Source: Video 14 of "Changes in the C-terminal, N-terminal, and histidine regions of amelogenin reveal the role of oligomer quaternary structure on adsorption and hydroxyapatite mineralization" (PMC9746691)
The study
The authors remove chosen residues from recombinant amelogenin and test how each change affects its interaction with hydroxyapatite (HAP), the mineral of enamel, and mineral formation in vitro. No cells are filmed.

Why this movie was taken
It belongs to a concentration series for variant H8, which lacks eight histidines of the central region. The (100) face of a micron-sized single HAP crystal is imaged by in situ atomic force microscopy in 25 mM Tris buffer, pH 8.0, at ambient temperature, with about 31 µg/ml H8. There is no fluorescent label; the brown-to-yellow colour presumably shows surface height, brighter being higher, but no colour scale is given. Single panel, 31 frames. The clock runs from 0 to 95.08 min; the paper defines time zero as injection of protein solution into the liquid cell. Scale bar 200 nm.

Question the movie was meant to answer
Does the appearance of the crystal surface change after the H8 solution is added, and if so how, where and how fast?

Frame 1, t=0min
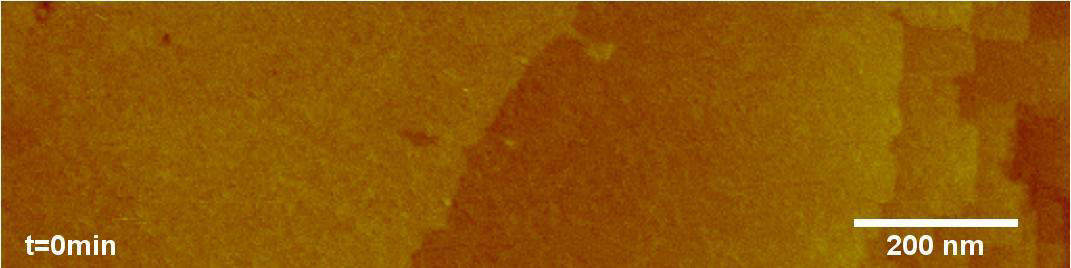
The system is a purified enamel protein meeting the mineral it helps shape, with no cells present. In developing enamel, ameloblasts secrete amelogenin, which self-assembles and is thought to guide the growth of long apatite crystals; proteases later remove it. From other work, its charged ends are implicated in apatite binding, while the histidine-rich central region contributes to pH-sensitive assembly. H8 lacks eight of those histidines. At pH 8.0 most histidines should be uncharged, so any effect of losing them may come through protein folding or protein–protein contacts as much as through charge. The experiment asks whether H8 still adsorbs on the (100) face, and whether it lands singly, as clusters or as a layer.

At injection, the crystal looks essentially bare. Its broad terraces are smooth, apart from a few small pits, and meet at sharp steps: one long oblique edge, and a staircase of blocky, right-angled edges that probably follow lattice directions. The close-up shows only fine texture, with no population of discrete particles. A few thin bright streaks could be loosely held material dragged by the tip, or scan noise, so they do not establish binding. This is the reference against which new raised features, or moving steps that would indicate growth or dissolution, can be judged.

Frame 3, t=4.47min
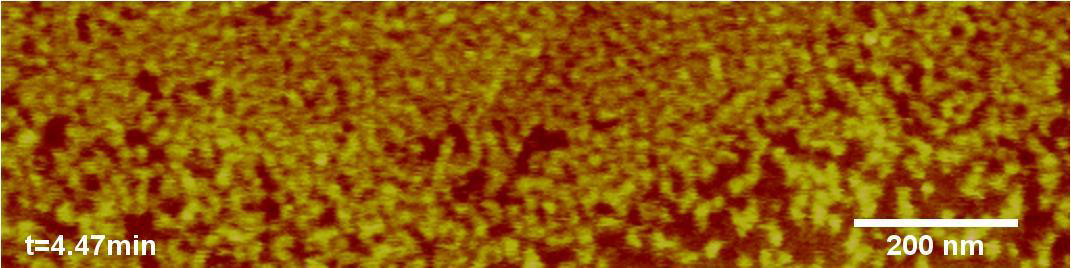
H8 binds the (100) face within minutes, so losing the eight central histidines does not abolish adsorption at this concentration. The 1.18 min scan seems to catch its arrival: rounded particles, very roughly 15–25 nm across, cover about 15% of the upper quarter on both sides of the oblique step, then thin out to bare crystal below. That boundary lies along the scan lines, as expected if the tip was moving upward when protein reached the surface, so it marks time rather than place. The quarter of the field leading to the right-angled staircase holds only about a fifth as much along the same lines; slower attachment or tip disturbance could cause this. Some particles are smeared, so the first arrivals are probably held weakly.

By 4.47 min the particles form a near-continuous, granular layer over the terraces and former staircase, with only a faint trace of the oblique step. The remaining low gaps are probably bare crystal. They are about four times commoner at the bottom than the top, which again fits filling during an upward scan, and the right-hand region has nearly caught up. From other work, amelogenin above about pH 7.2 forms nanospheres of 20–100 molecules (PMC9850436) that can come apart on apatite into a thinner layer (PMC4109566), so these are probably small clusters, broadened by the tip. Mineral precipitation is less likely: the deposits are rounded, and the steps had not clearly advanced before being buried.

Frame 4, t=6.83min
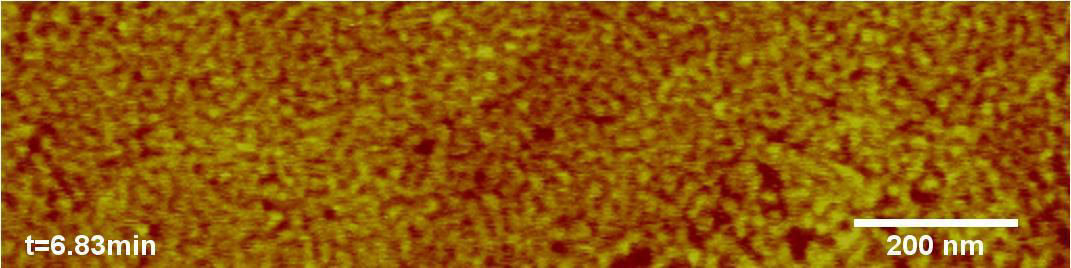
The H8 layer is closing: protein is filling the crystal left bare at 4.47 min, and adsorption is shifting from open terrace to leftover holes. The broad gaps toward the bottom and right have mostly filled with particles of similar size, leaving small pits and a few larger openings near the lower right. Because this lower region has largely caught up with the upper one, the earlier unevenness looks more like a difference in filling time than a preferred binding site.

Two central gaps have shrunk roughly in place, which suggests that the surrounding protein is not moving far. New particles probably land in the holes, though bound clusters could also spread or shift slightly to close them. Further filling should slow as the remaining spaces become too small for another cluster. No distinct taller population sits on top, so H8 seems to favour mineral over already bound protein, consistent with a single layer of particles, although without a height scale its thickness is unknown.

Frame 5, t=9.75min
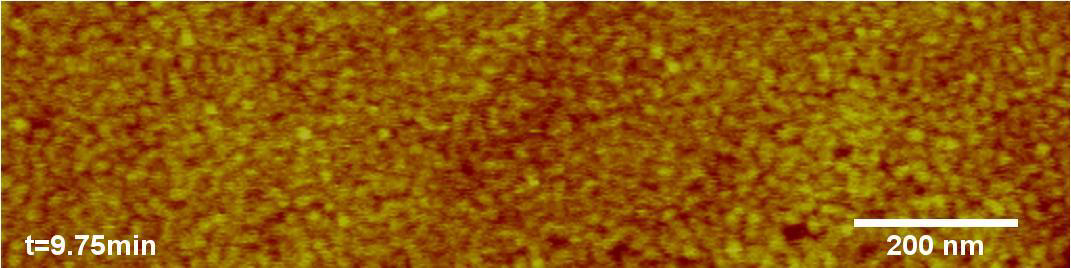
H8 has now covered nearly all of the visible (100) face, and adsorption is nearing saturation. The elongated hole near the lower right and the two central gaps have filled almost to the level of the surrounding granules, and the openings along the lower edge have mostly closed. One obvious hole, just left of the scale bar, remains, smaller than before. Most of the layer formed in the first few minutes, and this interval mainly completed it, as expected when protein has little exposed mineral left to bind.

The last hole may simply be late to fill by chance, or it may overlie a weaker binding site; the bare crystal showed no pit there at 0 min. The new cover has the same grain size as the old, so H8 probably adds similar small clusters rather than growing existing ones. A few granules stand slightly higher, but they are too sparse to show a second layer. After a shared drift of about 8 nm, much of the granule pattern matches the previous scan, so many clusters stayed where they had bound while the last holes filled around them.

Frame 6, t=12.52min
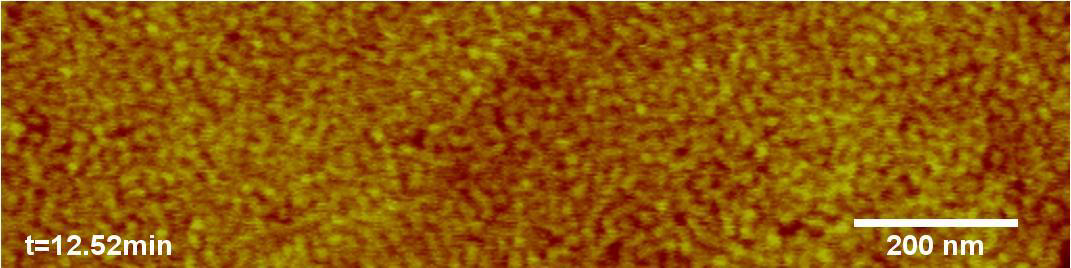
H8 coverage has essentially levelled off: the layer is continuous and looks much as it did at 9.75 min. The last obvious hole, just left of the scale bar, has shrunk to a spot little larger than the ordinary gaps between granules. With almost no exposed apatite left, net adsorption should be close to zero, even though protein probably remains in solution.

Broad, slightly lower patches in the middle of the field and near the right edge persist in both frames. They lie where the lower terraces beside the oblique step and the staircase lay before protein arrived, so they are probably relief of the buried crystal showing through a thin, even coat. Still no second layer builds on top, which supports H8 holding to mineral more readily than to itself at this concentration. Granules sit about 20–23 nm apart, and after a shared drift of about 6 nm a good part of their pattern repeats from the last scan. Many clusters therefore stay put, although some change shape or place, and drift and tip noise blur part of the comparison.

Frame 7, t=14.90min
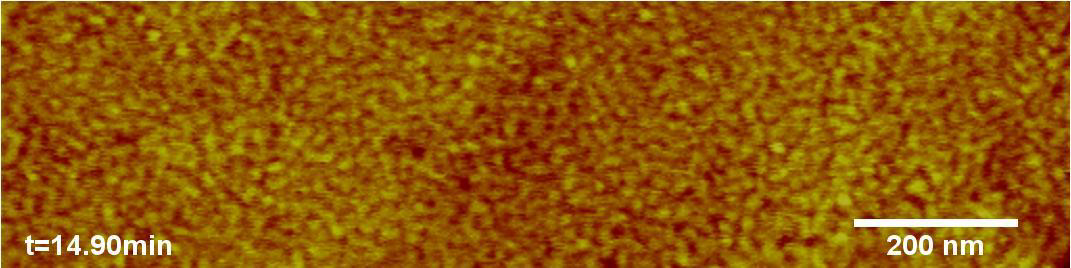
The H8 layer holds its plateau: over these 2.4 min it stays continuous, with no reopening of bare crystal and no second layer. Net adsorption therefore appears close to zero. Bound clusters mostly stay put rather than departures being matched by arrivals: the whole field has drifted downward by about 10 nm, and once this is allowed for, the granule pattern largely repeats. Exchange of single molecules inside clusters would still be invisible.

The last hole beside the scale bar has been divided into small pits that moved down with their neighbours. They are probably its remnants, with new or spreading protein between them, so this spot is still not packed like the rest. Some other granules differ between scans, leaving limited rearrangement and tip noise both possible.

The broad low areas in the middle and near the right edge persist for a third scan, as expected for relief of the buried crystal showing through a thin coat. A few brighter granules are isolated and do not signal multilayer growth or mineral forming on the protein.

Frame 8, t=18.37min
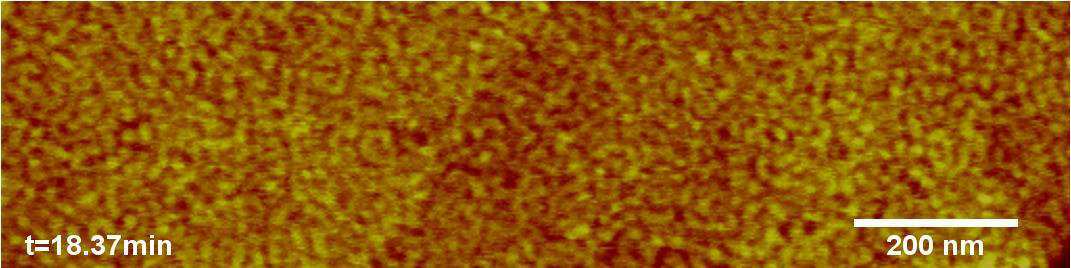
The H8 layer stays at its plateau. Over these 3.5 min it remains a continuous single coat of similar-sized granules, with no broad bare crystal reopening and no second layer. A pair of small pits just left of the scale bar keeps the same place among its neighbours as the last hole to fill. They are probably what is left of that hole, with the space between and around them too small or too poor a site for another cluster, and they are not evidence that protein is leaving.

The field has drifted upward by about 17 nm, and after allowing for this most of the brighter granules reappear. Individual clusters therefore hold their places for at least these minutes, although molecules could still exchange unseen. The broad low areas in the middle and near the right edge persist for a fourth scan. The left border of the central one now reads as a slanting boundary, which fits the oblique crystal step showing through a thin, conformal protein coat. Its apparent small shift is shared by the granules on top, so it is drift and not a moving step.

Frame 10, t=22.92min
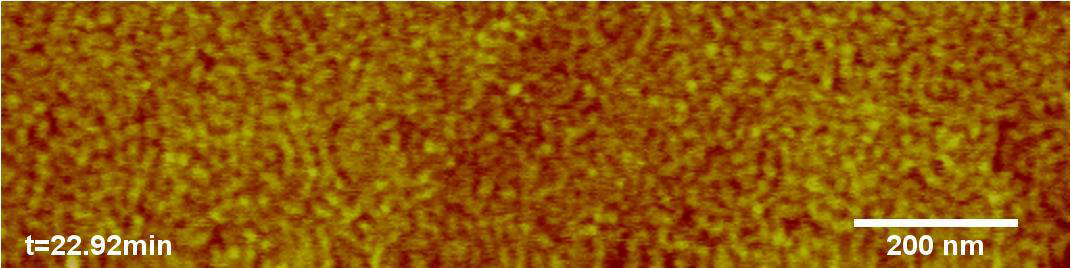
The H8 layer remains at its plateau, with no widespread loss of protein and no second coat. The one local change is near the right edge, where the low patch now has a sharp, upright left border, a slot roughly 60 nm long and 10 nm wide. At 18.37 min the same place held an irregular low area around a granule. The slot has square ends and lies, within about 10 nm, along the upright edge of the lowest step in the staircase seen before protein arrived. Buried relief beneath a thin coat is therefore the best explanation for its line. A few clusters may have shifted or left at the foot of that step, or the tip may simply have resolved the edge better. One scan cannot establish desorption, and nothing shows the step itself moving.

Elsewhere, much of the granule pattern reappears over the interval after a shared drift of roughly 10 nm up and to the right. Many clusters thus stay bound for these 4.5 min, although exchange of single molecules remains possible.

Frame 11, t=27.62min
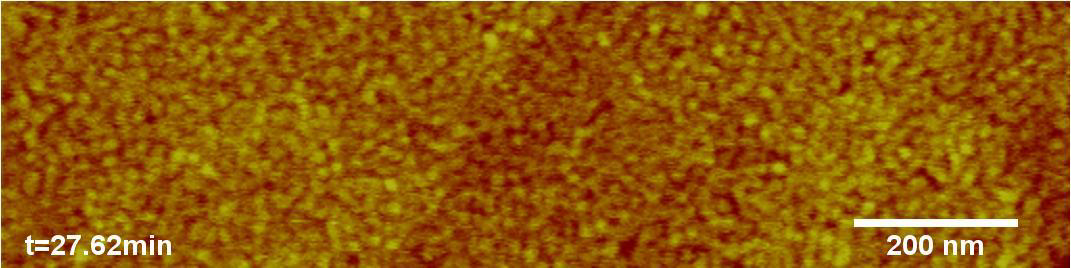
The H8 layer remains at its plateau, still one continuous coat with no second layer, while a few small gaps change. The upright slot near the right edge has largely closed. Its upper part now lies mostly at granule level, with a small pit near the old top, while a fainter, shorter left border remains lower down, allowing about 10 nm of drift. Clusters may have shifted into the slot or arrived from solution, though poorer tip resolution could also blunt it. The slot was therefore not lasting protein loss. Protein filling the foot of a buried step would look just like this, so its fading does not count against a step, and the broad low patches there and in the middle persist.

A short oblique gap just above the scale bar is distinct again. The same place already held a gap in earlier plateau scans, shallower at 22.92 min, so this is a recurrent weak spot in the packing more than a fresh opening. Much of the surrounding granule pattern can be followed through the interval with a shared sideways drift of about 11 nm, so local adjustment goes on between clusters that mostly stay bound for minutes.

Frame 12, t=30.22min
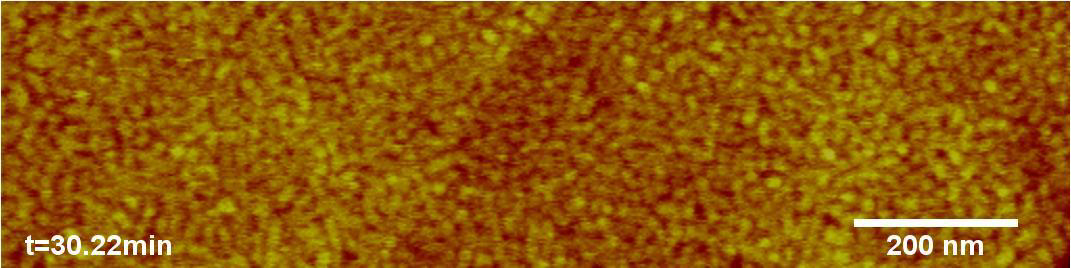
The H8 layer stays at its plateau, and many of its clusters and gaps again hold their places, here for 2.6 min. Above the scale bar, a bright granule with a pit directly beneath it can be found in both scans, along with another bright granule and several small pits. All fit one shared upward drift of roughly 5 nm, and the rest of the field follows the same shift. Because neighbours keep their relative positions, wholesale shuffling or rapid exchange of whole clusters is unlikely. Some granules still differ, so part of the layer may be adjusting, and replacement of individual molecules inside a cluster would be invisible.

The oblique gap just above the scale bar has faded to a shallower depression, so it was not the start of protein loss. The broad low areas in the middle and near the right edge persist, as expected for buried crystal relief. No second layer or mineral deposit appears.

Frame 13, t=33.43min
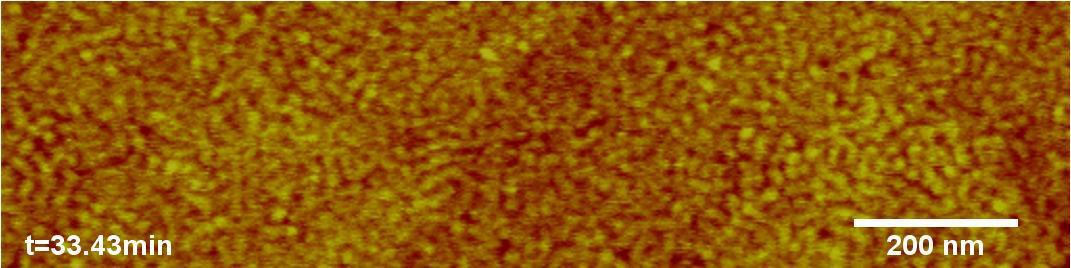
The H8 layer stays at its plateau, and its clusters mostly stay where they are bound. The whole field has shifted downward by roughly 15–20 nm, as drift would do. Allowing for this, a bright granule just above the end of the scale bar, a pair of granules above it, and a granule with a pit at its left side all reappear in nearly the same arrangement. Farther off, a bright granule near the top centre fits the same shift. This strengthens the view that many clusters hold for minutes at a time, probably through several contacts with apatite and crowding by neighbours, though molecules could still swap unseen.

The low patch near the right edge moves with these granules, as expected if it belongs to the crystal or its coat, but its deepest gaps have changed shape, so small local adjustments remain possible. Gaps look sharper at mid-height toward the left and centre, more likely a change in tip resolution than protein loss. No second layer or mineral deposit appears.

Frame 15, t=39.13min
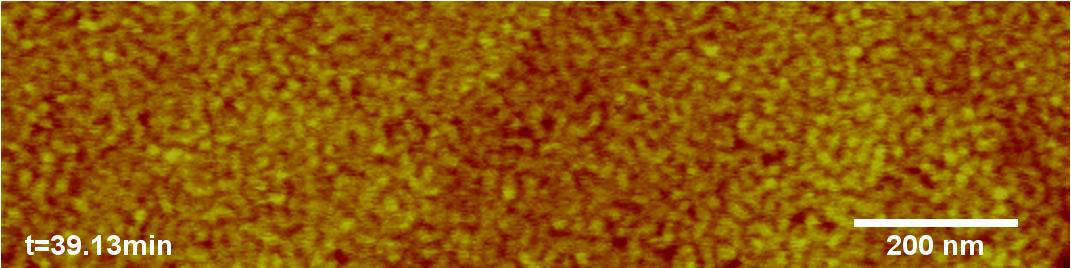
The H8 layer stays at its plateau, still one coat, with many clusters in place for nearly 6 min. Bright granules at the left, near the centre and just above the right end of the scale bar reappear after allowing for roughly 10–20 nm of upward drift. That argues for slow turnover of whole clusters, though individual molecules could still exchange.

The one local change is a pit about the size of a granule, above and to the left of the scale bar. It was not distinct at 33.43 min, had opened by about 36 min, and was still there at 39.13 min, moving with its neighbours. A cluster may have left or shifted aside, with no full replacement yet. This is too local to signal net desorption.

The central low patch keeps its slanting upper-left border, which also drifts with the granules and may be the original oblique crystal step beneath the coat. The sharper gaps at the left have softened, supporting a change in tip resolution.

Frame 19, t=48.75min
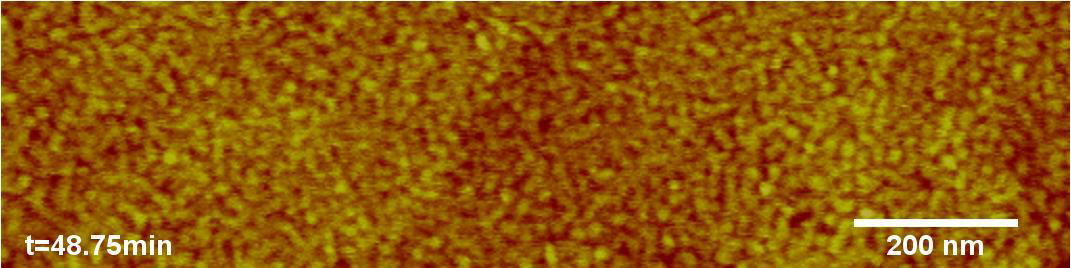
The H8 layer stays at its plateau, and some of its clusters now appear to hold for nearly 10 min. A bright granule toward the left and another above the middle of the scale bar stay in place through this interval, with only a few nanometres of drift. A narrow gap below and left of the second granule also stays open, as does a deeper one in the central low patch. If protein remains in solution, lasting gaps suggest a jammed layer whose spaces are too small for another cluster, though a local pit or weak binding site could do the same.

Other granules change outline between scans, so slight movement, exchange or tip noise remains possible. The granule-sized pit seen at 39.13 min was visible around 44 min but is now indistinct, so it did not spread into wider loss. Small gaps persist just left of the scale bar, near the last hole to fill, which weakly favours a locally poorer site. No second layer or mineral deposit appears.

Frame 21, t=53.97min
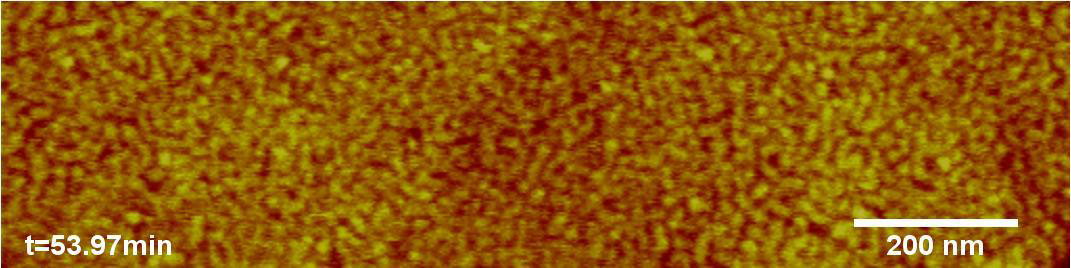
The H8 layer stays at its plateau, and the same clusters can now be followed for nearly 15 min. The bright granule toward the left and the one above the middle of the scale bar keep their places in each scan, allowing for about 5 nm of shared drift. A third near the top centre holds over this interval too. Dwell times this long suggest that a cluster rarely breaks all its contacts with apatite at once, although single molecules could still swap.

Many gaps last as well. The one just below the left granule persists and looks deeper, perhaps because a neighbouring cluster shifted slightly. A pit beside the left edge of the central low patch became distinct by about 51 min and remains. Of the pair just left of the scale bar, where the last hole filled, one has nearly closed but the other is still clearly open, which keeps alive the idea of a locally poorer site there. Openings and closures roughly balance, so there is no sign of net loss. A few extra bright granules are too sparse to mark a second layer.

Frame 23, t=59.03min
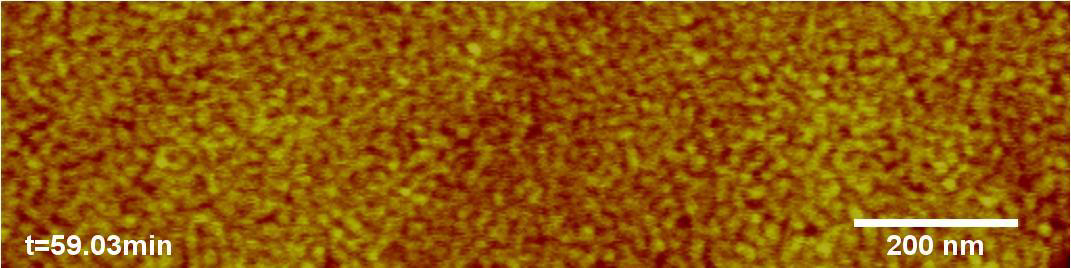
The H8 layer stays at its plateau, and its longest-followed clusters have now held for about 20 min. The bright granule toward the left and the one above the middle of the scale bar remain in each scan, and so do the one near the top centre and another to its right. All move less than about 10 nm in the same direction, as drift would give. Bound clusters therefore outlast by far the few minutes the layer took to form, so release of a whole cluster is probably rare.

The gaps between them last about as long. One deep gap in the central low patch survives at a spot that was among the last to fill, while another to its upper right fills, and the gap below the left granule is narrower but still there. The pit beside the left edge of the patch is less lasting and is indistinct by about 56 min. Lasting gaps are what a jammed coat should show: neighbours that do not move leave spaces that no new cluster can enter. Slight shifts or occasional refilling could close the others, although tip variation remains possible. Coverage shows no net loss, and no second layer or mineral deposit appears.

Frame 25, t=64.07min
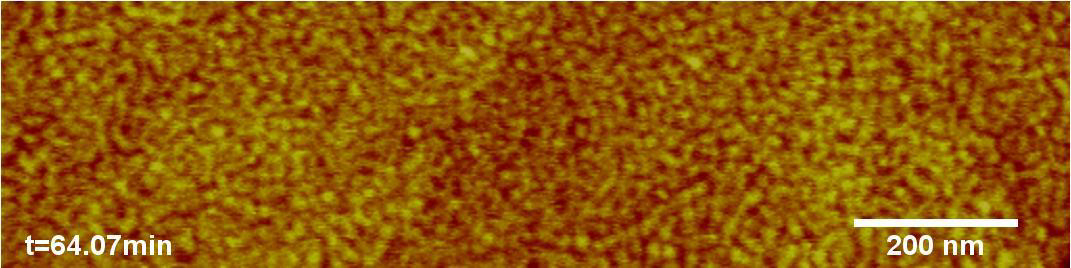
The H8 layer stays at its plateau, with firmly held clusters among a few gaps that keep adjusting. The bright granule near the top centre, its smaller neighbour and another farther right all reappear with about 5–10 nm of shared drift, so the top-centre cluster has now been followed for about 15 min. A granule just above the right end of the scale bar and a close pair above its left part also hold. The bright granule toward the left is a little less prominent but keeps its place, extending its record from about 20 to about 25 min. Its change in prominence could be a change of shape or of tip resolution.

Near the close pair, a narrow gap persists and looks wider by 64.07 min, perhaps because a neighbouring cluster shifted slightly. A gap in the central low patch also survives, as expected if remaining spaces are too small to admit another cluster. Neither marks net desorption, and no second layer or mineral deposit appears.

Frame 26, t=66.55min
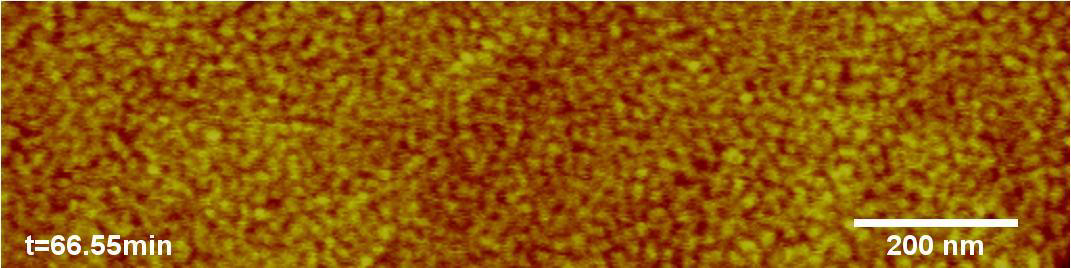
The H8 layer stays at its plateau, and in the low patch near the right edge most clusters keep their neighbours. The bright granule just above the right end of the scale bar, another near the top of the patch and one below the bar, with a gap beside it, all reappear after a shared drift of roughly 5–8 nm. Such coherent movement fits clusters fixed to the crystal rather than sliding over it.

Gaps there change more. A pit in the middle of the patch now looks like a sideways slot about 30 nm long, and a distinct pit lies below it. A neighbouring cluster may have shifted or left, but one scan cannot separate this from tip variation, and earlier gaps like these closed again.

The top-centre cluster probably persists, though it now sits in a short oblique row of bright granules beside the central low patch, making its identity less certain. The row could follow buried crystal relief; it is too small to mark a second layer.

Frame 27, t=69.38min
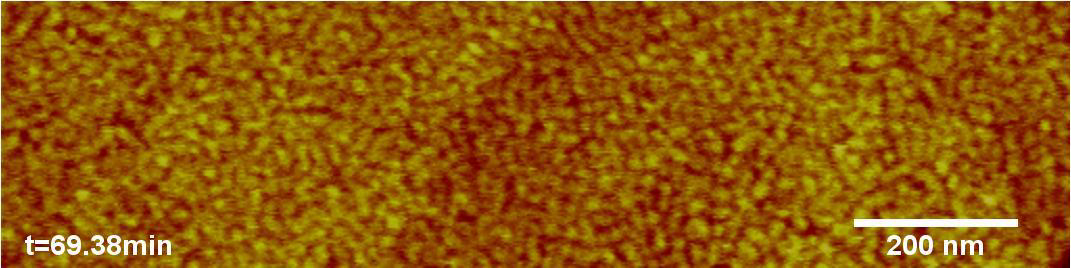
The H8 layer stays at its plateau, and a whole neighbourhood of clusters between the central low patch and the scale bar stays bound as a unit. Several bright granules there, along with the gaps beside and beneath them, reappear after a shared shift of roughly 15 nm up and to the right. Since both granules and gaps keep their spacing, drift explains the motion better than protein sliding over apatite.

Within this fixed pattern, one small gap just left of the scale bar, at the site of the last hole to fill, has widened to about 20 nm, perhaps because a neighbouring cluster shifted or left. Just above the left end of the bar, a brighter granule now stands where the coat was ordinary in height. It could be a cluster landing on the layer or a tip artefact, and one such spot does not make a second layer.

The oblique row of bright granules near the top centre is shorter, but several still line up along the upper edge of the buried oblique step, whose slanting border has not moved relative to the coat. Clusters perched on that edge would stand slightly higher than those beyond it.

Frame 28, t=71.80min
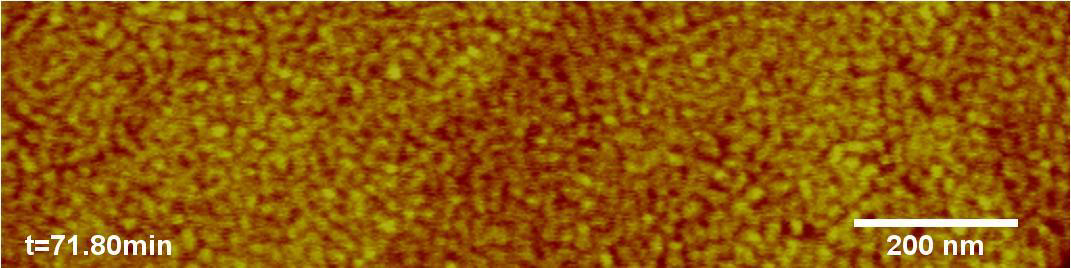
The H8 layer stays at its plateau, one continuous coat with no broad loss of protein. The brighter spot above the left end of the scale bar now looks like a small group of raised granules, roughly 40–50 nm across, with gaps between them. Its presence in a second scan weakens the idea of a one-off tip artefact. A few clusters may have landed on the coat or been pushed up by crowded neighbours, but sharper imaging there could also make existing granules stand out. It is still far too local to mark a second layer or mineral growth.

Toward the left edge, narrow winding gaps now separate granules that blended together before. The granules themselves keep nearly the same arrangement there as at 69.38 min, after a small drift of about 5 nm, so this interval extends the record of clusters staying bound. Changed tip resolution is therefore more likely than rearrangement. The low areas in the middle and near the right edge persist, as expected for buried crystal relief.

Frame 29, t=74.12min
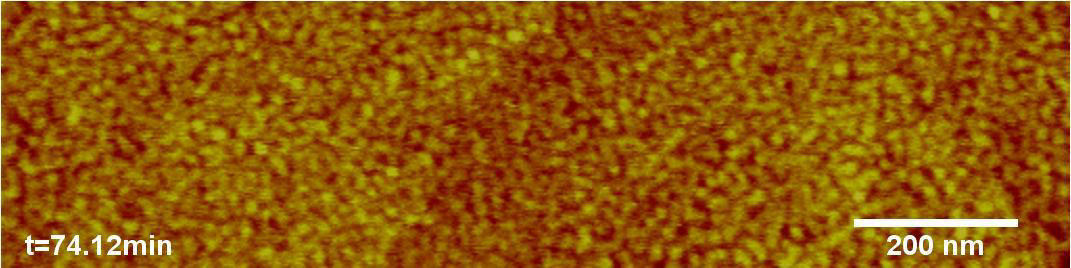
The H8 layer stays at its plateau, but one cluster has probably left its place or shifted. Toward the left edge, surrounding granules and gaps, including a branched gap, keep nearly the same arrangement after about 4 nm of downward drift. Within that pattern, a granule of ordinary height has given way to a pit roughly 20–25 nm across, about one cluster wide. A similar pit a short way to its right has become shallower, as refilling or a neighbour shifting in could cause, so there is no sign of net loss. Since the neighbours stay put, any change involves single clusters, although one scan cannot rule out tip variation.

The raised group above the left end of the scale bar now blends more into the coat, so it was not the start of a second layer. Bright granules line more of the slanting border of the central low patch near the top, along the upper edge of the buried oblique step.

